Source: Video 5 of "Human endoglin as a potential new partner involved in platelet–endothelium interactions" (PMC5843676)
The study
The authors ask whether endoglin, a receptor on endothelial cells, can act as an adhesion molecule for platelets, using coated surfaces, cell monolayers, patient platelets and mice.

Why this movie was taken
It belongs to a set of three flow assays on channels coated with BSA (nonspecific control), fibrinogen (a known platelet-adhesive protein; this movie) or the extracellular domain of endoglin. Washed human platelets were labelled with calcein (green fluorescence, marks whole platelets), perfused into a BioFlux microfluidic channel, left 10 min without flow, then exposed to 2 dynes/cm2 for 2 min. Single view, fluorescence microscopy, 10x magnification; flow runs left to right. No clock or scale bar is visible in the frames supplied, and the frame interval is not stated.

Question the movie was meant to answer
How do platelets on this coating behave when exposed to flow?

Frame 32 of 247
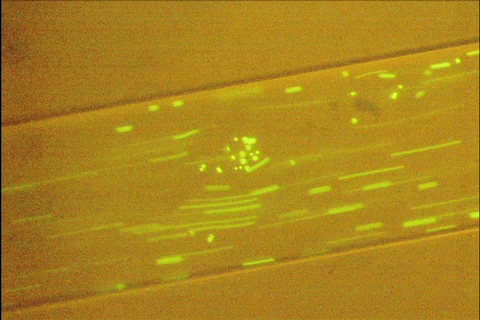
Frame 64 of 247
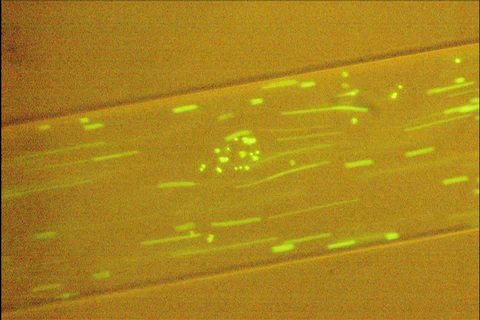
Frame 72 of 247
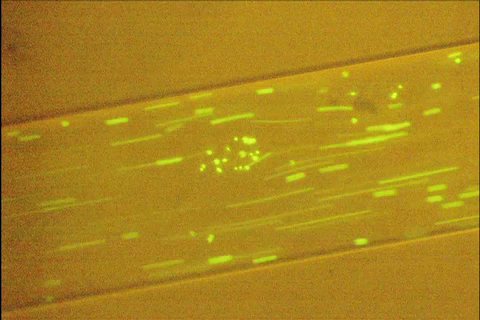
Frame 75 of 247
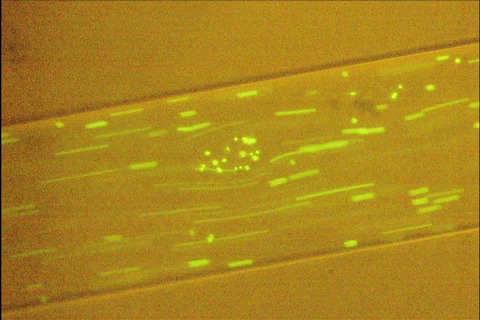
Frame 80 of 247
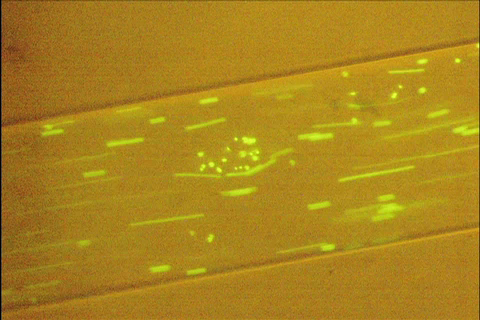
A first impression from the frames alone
Platelet paths detour around the cluster as if around an invisible solid body. Passing platelets bend sharply at the leading edge and hug both flanks (for example frames 28, 64, 77-84, 112, 120 and 224), while those entering creep and then speed up at the downstream edge. A few thin, separated platelets should not steer flow this widely. A transparent gel, fibrin-like aggregate, unlabelled cells or debris could do so (inference). If so, the most striking adhesion in this movie is to an obstacle and its shelter, not simply to a flat coating.

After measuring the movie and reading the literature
Flowing platelets detour around a hidden obstacle
In the one fibrinogen-channel movie, passing platelets bend around the main platelet cluster as water bends around a stone, and 12 of 21 stuck platelet spots lie on or at the edge of that flow obstacle, whose material and height are unknown.

What the movie cannot tell comes first. No height scan, fibrin label or bead tracing exists, and there is one fibrinogen movie with one main cluster. What the obstacle is, how tall it is, and whether it causes platelets to stick are untested.

The detour itself is real. Platelets approaching the cluster fan apart, pass along both flanks and close again behind it. Flow round a solid ellipse explains 86% of the direction changes within 90 px and none without the ellipse; 5 of 5 empty places show no such pattern. Odd and even frames and all three thirds give the same obstacle size, so it was not built during the recording. Its overlap with the outline of the stationary spots is fair, not exact (0.66). Slow and fast in-focus platelets bend in the same sense, though the fastest bend less at one flank.

Creeping then speeding up rests on few cells: one platelet slowed from about 13 to 2 px per distinct frame and left at 3-4, a second crossed slowly, a third stayed at the leading edge. Movement runs right to left, opposite to the caption.

Controls mostly agree. Neither flat-coated movie (BSA, endoglin) has a comparable detour, with incomplete coverage in endoglin; both endothelial movies do, strongly at one site and irregularly in the other, in channels where rounded cells are visible. A second detour sits on a textured patch beside debris. Against a simple story, one of four single platelet spots and a platelet pair also bend flow locally. In endoglin, 4 of 49 testable peaks exceed the random limit, near chance.

The best explanation is a raised, partly unlabelled body. A full-height plug is unlikely because platelets pass through, but the two optical height cues were inconclusive. Debris, gel, cells or an aggregate formed in the earlier static hold all remain. 'Invisible solid body' is therefore partly supported: obstacle yes; solid and separate from platelets, not shown.

The searched text does not mention this. Fig. 1b likely shows the same field: landmarks and walls align, though axis scales differ and two of four single spots have no evident match. In the movie 12 of 21 spots lie on or at the edge of the obstacle (9 inside), in under 3% of the channel. That makes the picture a poor example of even adhesion; it does not challenge the replicated averages.

The physics is ordinary, and a protocol already warns of dust on fibrinogen channels. What remains new is one measured example.

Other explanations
1) Platelet aggregate, partly unlabelled, is itself the obstacle (about 0.35, within the 0.8). For: the paper says platelets on fibrinogen are 'sometimes adherent to one another' (static assay); the platelet pair bends flow (6.38). Against: labelled spots are separated, and 2 followed platelets pass between them; obstacle size does not change over the movie.
2) Debris or gel present before the platelets (about 0.45, within the 0.8). For: visible debris with its own detour in the same channel. Against: no clear edge at the cluster.
3) The visible platelets alone (about 0.1). Against: 3 of 4 single spots here bend nothing; endoglin 4 of 49, near chance. For: the fourth spot and the pair do.
4) Gas bubble or full-height plug (about 0.05). Against: no dark rim; platelets pass through.
5) Wall or PDMS defect (about 0.05). Not excluded without a height scan.
6) Video artefact. Rejected: the pattern is fixed in place, survives odd/even and thirds splits and is absent in Videos 4 and 6 with the same analysis.

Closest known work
Nearest: PMC7854274 (opened), protocol for platelets on fibrinogen in straight microchannels: dust and impurities can affect the fibrinogen coating and interfere with platelet adhesion. Same hazard. Left as new: only a measured example of flow bending at a platelet cluster, in one channel.
PMC9739718 (opened): partial-height disc in a thin cell, classic Hele-Shaw-like flow. Same physics; foam.
PMC11936424 (opened): simulated permeable clots; permeability hardly changes streamlines at low Reynolds number. Simulation only.
PMC4682839 (opened): pathlines and shear around grown thrombi. Different assay.
PMC6499196 (abstract only): deliberate ridge obstacles over endothelium.

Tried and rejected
Full-height plug: not accepted. Moving-signal occupancy as a shelter measure: 0.16-0.17 inside, 0.17-0.19 outside, uninformative. Streak broadening: 1 of 3 events. Diffuse occupancy: within the control range. Bright-field outline: none convincing. 'Isolated platelets never deflect': dropped, 3 of 4 only. 'Footprint matches the cluster outline': narrowed to IoU 0.66. 'Strictly most spots inside': dropped, 9 of 21. Obstacle growing during the movie: no size change over thirds. Literature searches for accidental obstacles: no direct report found beyond the dust warning.

